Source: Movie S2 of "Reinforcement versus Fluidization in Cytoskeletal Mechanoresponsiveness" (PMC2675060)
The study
The authors plate single human airway smooth muscle cells sparsely on collagen-coated polyacrylamide gels containing fluorescent beads, stretch them by pressing an indenter into the gel, and map the forces the cells exert on the gel over time.

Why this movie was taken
It shows one cell given a single transient non-homogeneous stretch, made by indenting the gel with a microneedle; other experiments used homogeneous stretch. No drug treatment is mentioned. This is a computed map, not a direct image of the cell: tractions (force per area) are calculated from bead displacements relative to a reference image taken after detaching the cell. Colour gives traction magnitude (bar from 0 to above 700, black low, red high; unit not printed); small arrows presumably show traction vectors. The white line is presumably the cell contour, traced by hand from a phase contrast image at the start. Axes are in µm. The clock is in the title; the caption gives about 600 s in total, with stretch between 2 and 11 s. Blue square blocks and doubled lettering in late frames look like video decoding faults.

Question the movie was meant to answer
How, if at all, do the size and distribution of the cell's tractions change over time after a single non-homogeneous stretch?

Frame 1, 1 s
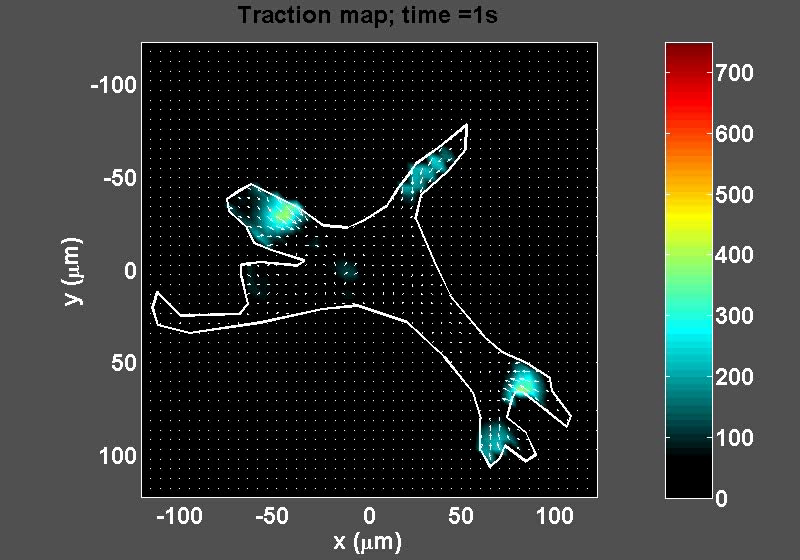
This airway smooth muscle cell is adhering to a soft collagen-coated gel and pulling on it. In such cells, myosin II slides actin filaments within stress fibres, and integrin-based focal adhesions pass that tension to the collagen. Because the cell has no neighbours, its pulls must balance one another through the cytoskeleton, so the traction map reads out its internal prestress. The coming stretch probes two known and opposing responses: reinforcement, in which strained adhesions and actin strengthen and pull harder, and fluidization, in which actin and crossbridge links are disrupted so that tension falls and then slowly recovers. A local indentation strains the cell unevenly, so its parts may respond differently.

At 1 s, before the stretch, the cell is holding its resting contractile tone. It pulls mainly through three extensions: the broad lobe and one branch of the opposite, forked arm peak just under 400, while the other branch and the slender third arm peak only a little above 200. Arrows there point largely back toward the cell body, as expected of contraction. The long thin process exerts little traction, and the cell body carries only one faint patch, near 100, so stress fibres probably span the interior and anchor near the ends; actin and adhesions themselves are not imaged.

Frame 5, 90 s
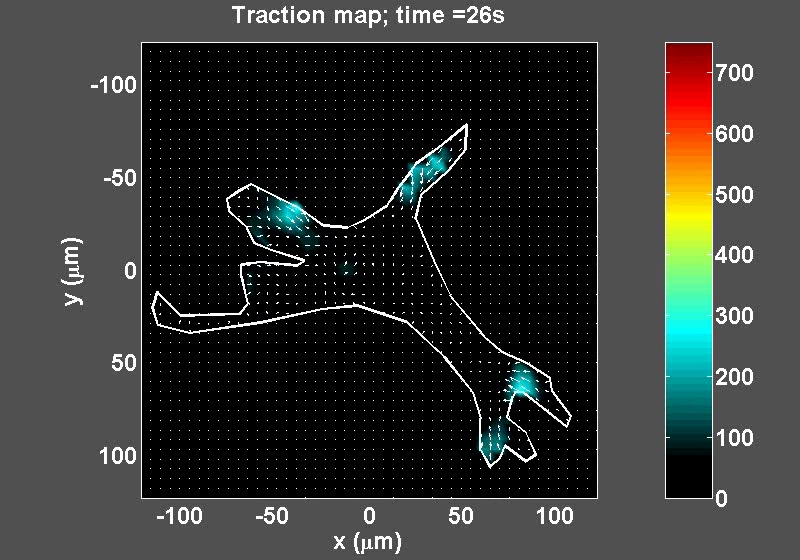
The stretched cell has come out of the stretch with less tension than it had before, which is the fluidization response. By the movie's clock, its summed visible traction at 12 s, just after the stretch ends, is about 40% lower than at rest, and at 26 s the broad lobe and the stronger branch of the forked arm reach only about 250 to 300, down from just under 400. Neither has recovered appreciably since 12 s. A loss within about ten seconds suggests physical disruption, probably myosin crossbridges pulled off actin and actin filaments broken or depolymerized; in bladder smooth muscle cells, a brief stretch does lower F-actin at once (PMC2917357). No map covers the stretch itself, so a brief rise in pull while the gel was stretched cannot be excluded.

Arrows still point inward at the same extensions, so the cell remains anchored and contractile. The lobe's outer part has weakened most, losing over four-fifths of its summed visible traction by 12 s and still weak at 26 s, and some adhesion slip there is possible. The slender third arm is almost unchanged. The lobe and forked arm pull against each other, so stress fibres linking them probably lost tension together, at both ends.

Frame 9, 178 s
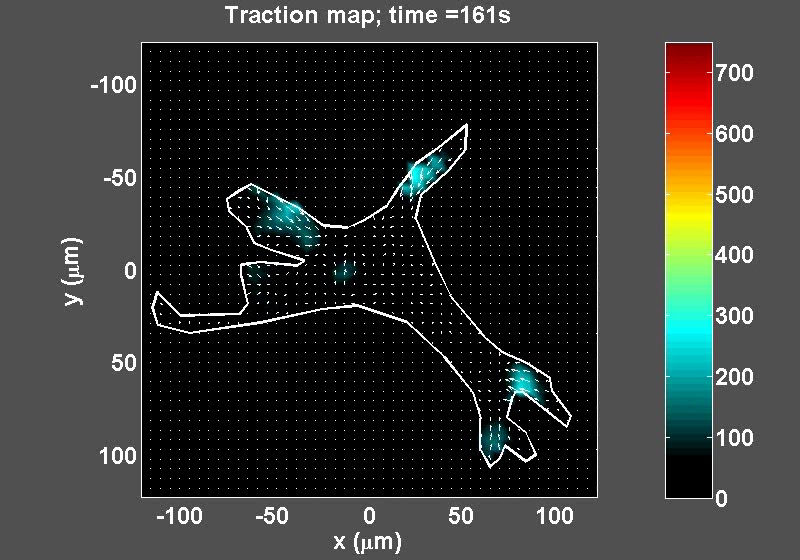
The cell stays in its fluidized, low-tension state: more than two minutes after the stretch, its summed visible traction is still only about two-thirds of the resting level. At 161 s by the movie's clock, the stronger forked branch still reaches only about 250 and its neighbour about 150. The broad lobe has fluctuated without a lasting gain in peak pull and is now near 210, more spread out than at 26 s. Tension was lost within about ten seconds, so rebuilding is far slower. It probably waits on actin repolymerization, crosslinking and myosin reattachment into load-bearing stress fibres, rather than on crossbridge cycling alone, which would act within seconds.

Arrows at the main sites still point inward, so the anchors hold. The slender arm keeps its pull, peaking near 300, but concentrates it closer to the cell body, perhaps as load shifts between adhesions along it. The weak traction spot beneath the cell body, near 100, stays where it was before the stretch, so the stretch did not create it; it may be a small interior adhesion, though it lies close to the map's lower visible limit.

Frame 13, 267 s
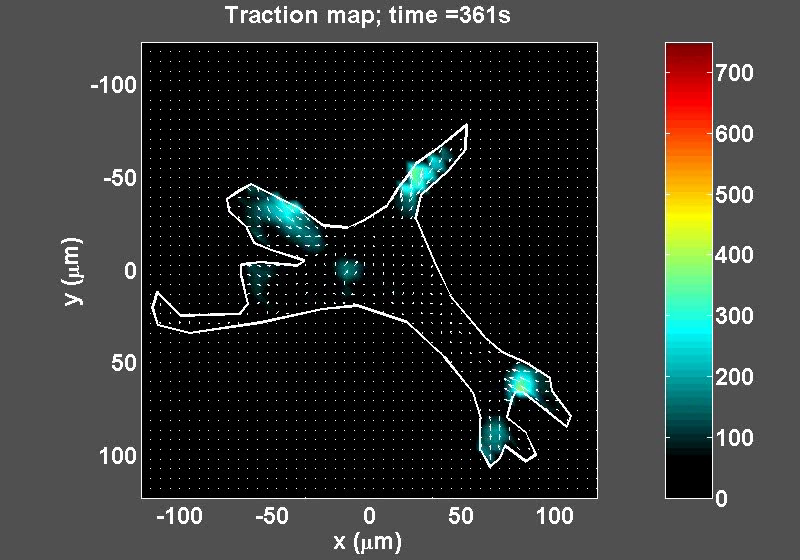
The cell is rebuilding its contractile tone steadily. By the movie's clock its summed visible traction climbs from about two-thirds of the resting level at 161 s to almost nine-tenths at 261 s, regains it at about 311 s and is roughly a tenth above it at 361 s. The stronger forked branch again peaks near 370, its level before the stretch, while the broad lobe peaks at only about 300 and its outer part, though doubled, still carries about two-thirds of its resting pull. This slow return fits recovery from fluidization, probably as actin filaments reassemble and myosin re-engages within fibres still tied to the same anchors.

Recovery is uneven. The slender arm, which never lost much, now peaks near 350, well above its resting level of a little over 200, and accounts for most of the excess in the total. This could be local reinforcement, or load shifting onto it while the lobe lags. The neighbouring forked branch, peaking near 180, has regained most of its pull. The spot beneath the cell body has strengthened to roughly 150, and its arrows point toward the slender arm, opposing that arm's pull. This supports an interior adhesion, perhaps joined to the arm by stress fibres.

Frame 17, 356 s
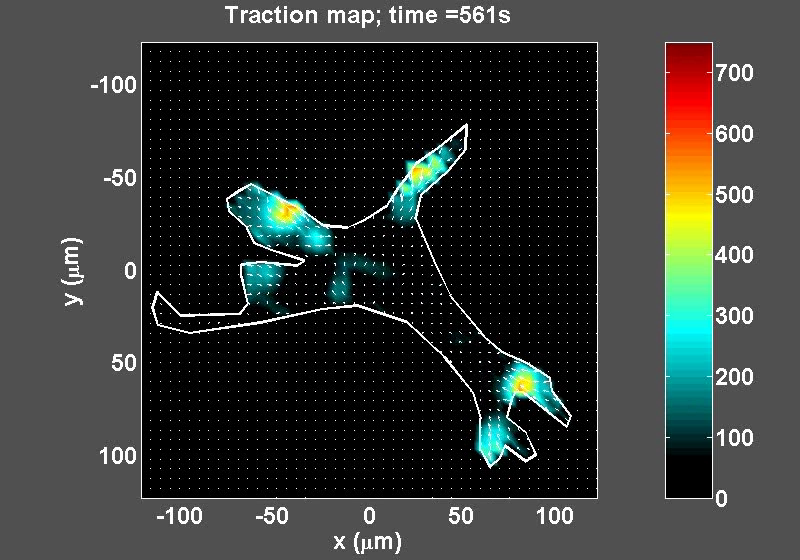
The cell has gone well past recovery: its summed visible traction is now more than twice its level before the stretch. By the movie's clock, the total rose only modestly to 411 s, then jumped by almost half by 461 s as the broad lobe, both forked branches, the slender arm and the region beside the base of the long process strengthened together. So synchronous a rise fits a cell-wide increase in contraction better than separate local repairs, and a free cell's pulls must balance. By 561 s the lobe peaks near 520, the stronger branch and slender arm near 500, and the neighbouring branch near 330.

Arrows still point inward at the original anchors, so renewed myosin pull on reassembled actin is probable, perhaps with adhesions reinforcing late. Spontaneous drift in tone could also explain the overshoot in this single cell.

The slender arm kept rising as the lobe caught up, which weakens the idea that it was merely taking the lobe's load. The traction beneath the cell body has spread from one spot into patches that change shape from map to map, so my earlier reading of one interior adhesion now looks doubtful.

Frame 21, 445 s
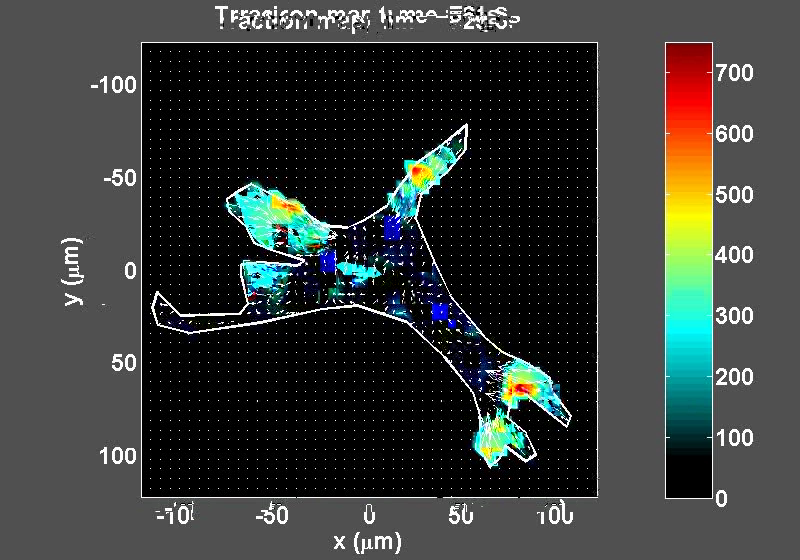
The cell is still building tension in the last map that can be trusted, at 611 s by the movie's clock, with no plateau yet. Its summed visible traction rose by about another eighth since 561 s, to some two and a half times the resting level. The stronger branch of the forked arm now peaks near 580 and its neighbour near 370; the broad lobe, which pulls against them, edged up to about 540, and the slender arm reached about 550. All four gained together, which suits a rise in contraction across the whole cell, probably with more myosin engaged on reassembled actin, and does not single out any one set of fibres. Traction beneath the cell body rearranged again, peaking near 180, and faint new patches appeared along the shaft of the forked arm.

Beyond 611 s, decoding faults corrupt the map and clock, so the apparent further rises and new interior patches are not evidence of cell behaviour. Overall, the cell fluidized promptly, recovered over minutes at largely the same anchors, then overshot; without an unstretched control, late reinforcement and spontaneous drift remain inseparable.

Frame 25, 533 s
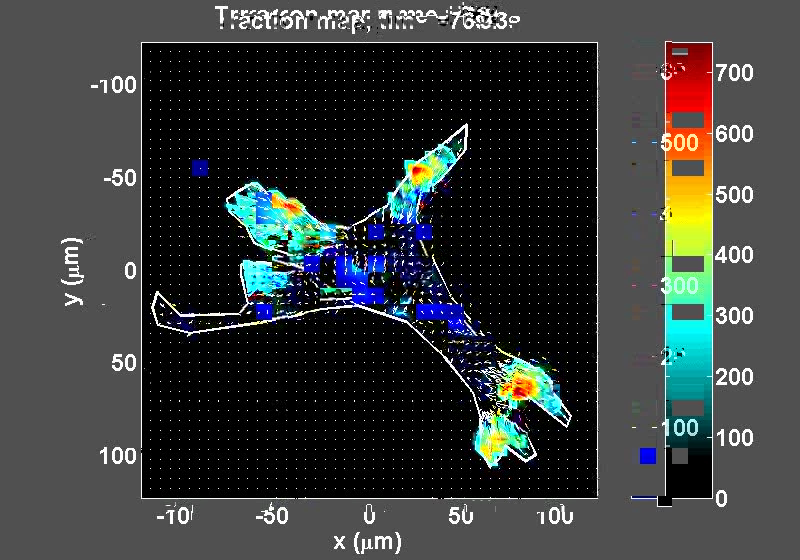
No further change in the cell's tension can be read over this interval, because decoding faults leave old image content mixed with new. The strongest pulls still sit in the broad lobe, slender arm and both forked branches, and arrows that can still be followed there point inward. This agrees with a cell that keeps contracting against the anchors it held before the stretch. It cannot show whether tone has reached a plateau, since apparently steady peaks may simply be carried over from earlier maps.

The patches beneath the cell body split, merge and nearly vanish between neighbouring maps while the main sites barely change. Focal adhesions usually assemble and disassemble over minutes, so this flicker is probably not adhesion turnover, and it gives no support to an interior anchor. The supported sequence therefore still ends at 611 s: prompt fluidization, slow recovery probably through actin reassembly and myosin re-engagement, then overshoot of unknown cause.

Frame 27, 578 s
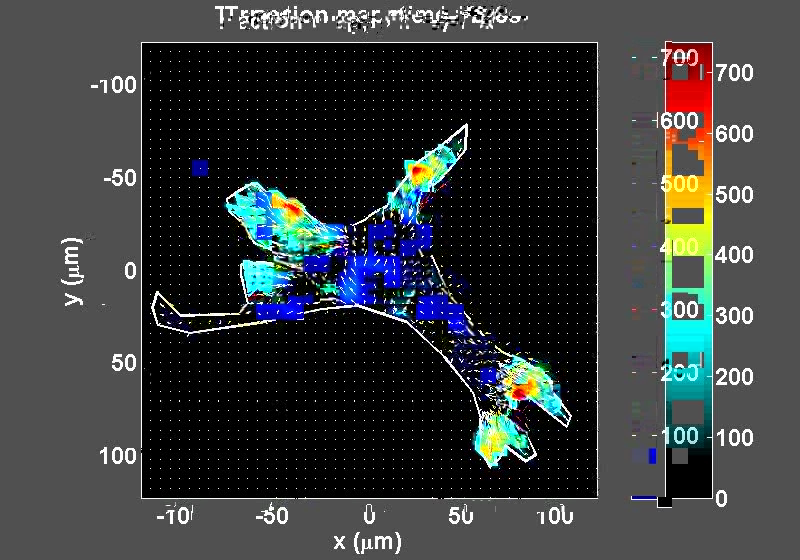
The cell's tone cannot be followed any further here, although what remains readable fits continued contraction against its original anchors. The broad lobe, slender arm and both forked branches still carry the strongest pulls, and the arrows that can be traced there still point mostly inward, so nothing suggests an anchor has let go. The lobe's peak looks slightly stronger while the stronger forked branch's looks smaller. That is not evidence of load redistribution, because decoding faults persist and a second set of scale labels, spaced differently from the first, suggests these maps do not share one traction scale. The new blocks under the cell body have straight edges and spread in steps, so they are not new adhesions.

The movie's trustworthy answer is unchanged. One uneven stretch fluidized the cell within seconds, and tension returned over minutes, probably as actin reassembled and myosin re-engaged. It had exceeded its resting level by 611 s. Whether it later plateaued, and whether the stretch caused the overshoot, remain open.

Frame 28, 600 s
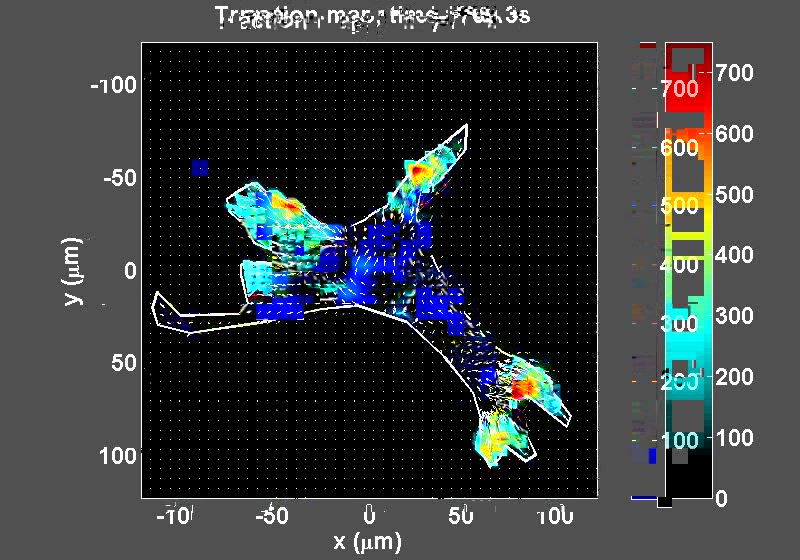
The cell most likely remains contracted on its original anchors, with no resolved change in tone over this last interval. The broad lobe, slender arm and both forked branches still carry the strongest pulls, and the arrows that remain readable there still point mostly inward. The lobe's peak looks slightly weaker again, undoing the small apparent gain of the previous map, so neither difference is evidence of load moving between anchors.

The shifting scale labels now span a slightly larger range. If that scale follows the cell's strongest traction, peak pull may still be creeping upward, but the decoding faults make this only a guess.

For this cell, then, uneven stretch caused prompt fluidization, not immediate reinforcement. Tension returned over minutes at largely the same extensions, probably as actin reassembled and myosin re-engaged, and exceeded its resting level by 611 s on the movie's clock. Whether the overshoot is delayed reinforcement or drift remains unresolved.

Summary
This isolated airway smooth muscle cell holds tension by pulling a soft gel inward from a few extensions. Its traction map therefore reports how well the contractile machinery, known to be myosin on actin linked to focal adhesions, carries load. At 1 s, the broad lobe and the stronger forked branch peaked just under 400, and the slender arm a little above 200. After the stretch (2 to 11 s by the caption), summed visible traction was already about 40% lower at 12 s and still a third lower at 161 s, when the lobe peaked near 210 and the stronger branch near 250. The slender arm largely kept its pull. Tension then returned steadily: the total regained its resting level at about 311 s, and by 361 s the stronger branch was near 370 while the lobe lagged near 300. Between 411 and 461 s the total jumped by almost half, with all the main sites rising together, and at 611 s it was about two and a half times the resting level, with peaks of about 540 to 580 in the lobe, slender arm and stronger branch. Fast loss and slow return suggest disrupted actin and crossbridges, then rebuilding, though neither was imaged; in bladder smooth muscle cells, F-actin falls at once after a brief stretch and returns within 5 min (PMC2917357). Later maps are corrupted.

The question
The movie answers this partly. Clock times 1, 12, 26 and 161 s show that traction fell promptly and stayed low, most clearly in the lobe and stronger branch. Times 211 to 361 s show recovery, and 411 to 611 s a rise well above the resting level. The main pulling sites stayed in the same extensions with arrows pointing largely inward, but their relative strengths changed, and weaker traction appeared around them and beside the long process. Fluidization followed by recovery is therefore well supported for this cell, although no map covers the stretch itself. In fibroblasts, pull rises during a held stretch and the drop on release has been attributed to plastic change or adhesion slip instead (PMC6299284). The cause of the overshoot is not established, because there is no unstretched control. In the companion movie of a homogeneously stretched cell, the contractile moment fell by about 80%, then levelled off near its starting value out to 1000 s without overshooting, so the overshoot is not a necessary part of recovery; one cell of each kind cannot show that uneven strain caused it. The maps after 611 s cannot show a plateau, and one cell cannot show how general this is.

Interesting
First, the slender arm was spared when the lobe and stronger branch weakened. It may have been strained less, or its fibres may resist disruption. I am fairly sure of the difference, not the cause. Mapping gel strain beneath each arm, then moving the indenter, would test this.

Second, the base of the long process pulled very weakly at 1 s but reached about 200 at 561 s. The cell may have recruited or strengthened adhesions there. The gain is clear, the mechanism a guess. Imaging paxillin and actin during traction mapping, with unstretched controls, would test it.

Third, recovery and overshoot look like two phases. Up to 361 s the sites recovered unevenly: the stronger branch regained its resting pull while the lobe's outer part stayed weak, as local repair of fibres or adhesions would give. After 411 s all the main sites rose together, as a cell-wide increase in myosin activity would give. I am moderately sure of the order, less of these causes. In the companion calcium movie of another unevenly stretched cell, the signal rose modestly to a peak at 60 s and was back near its start by 210 s, so a lasting early calcium rise is not an obvious explanation. Imaging calcium, actin and traction in the same cell, with local photorelease of a myosin inhibitor, could separate repair from renewed activation.

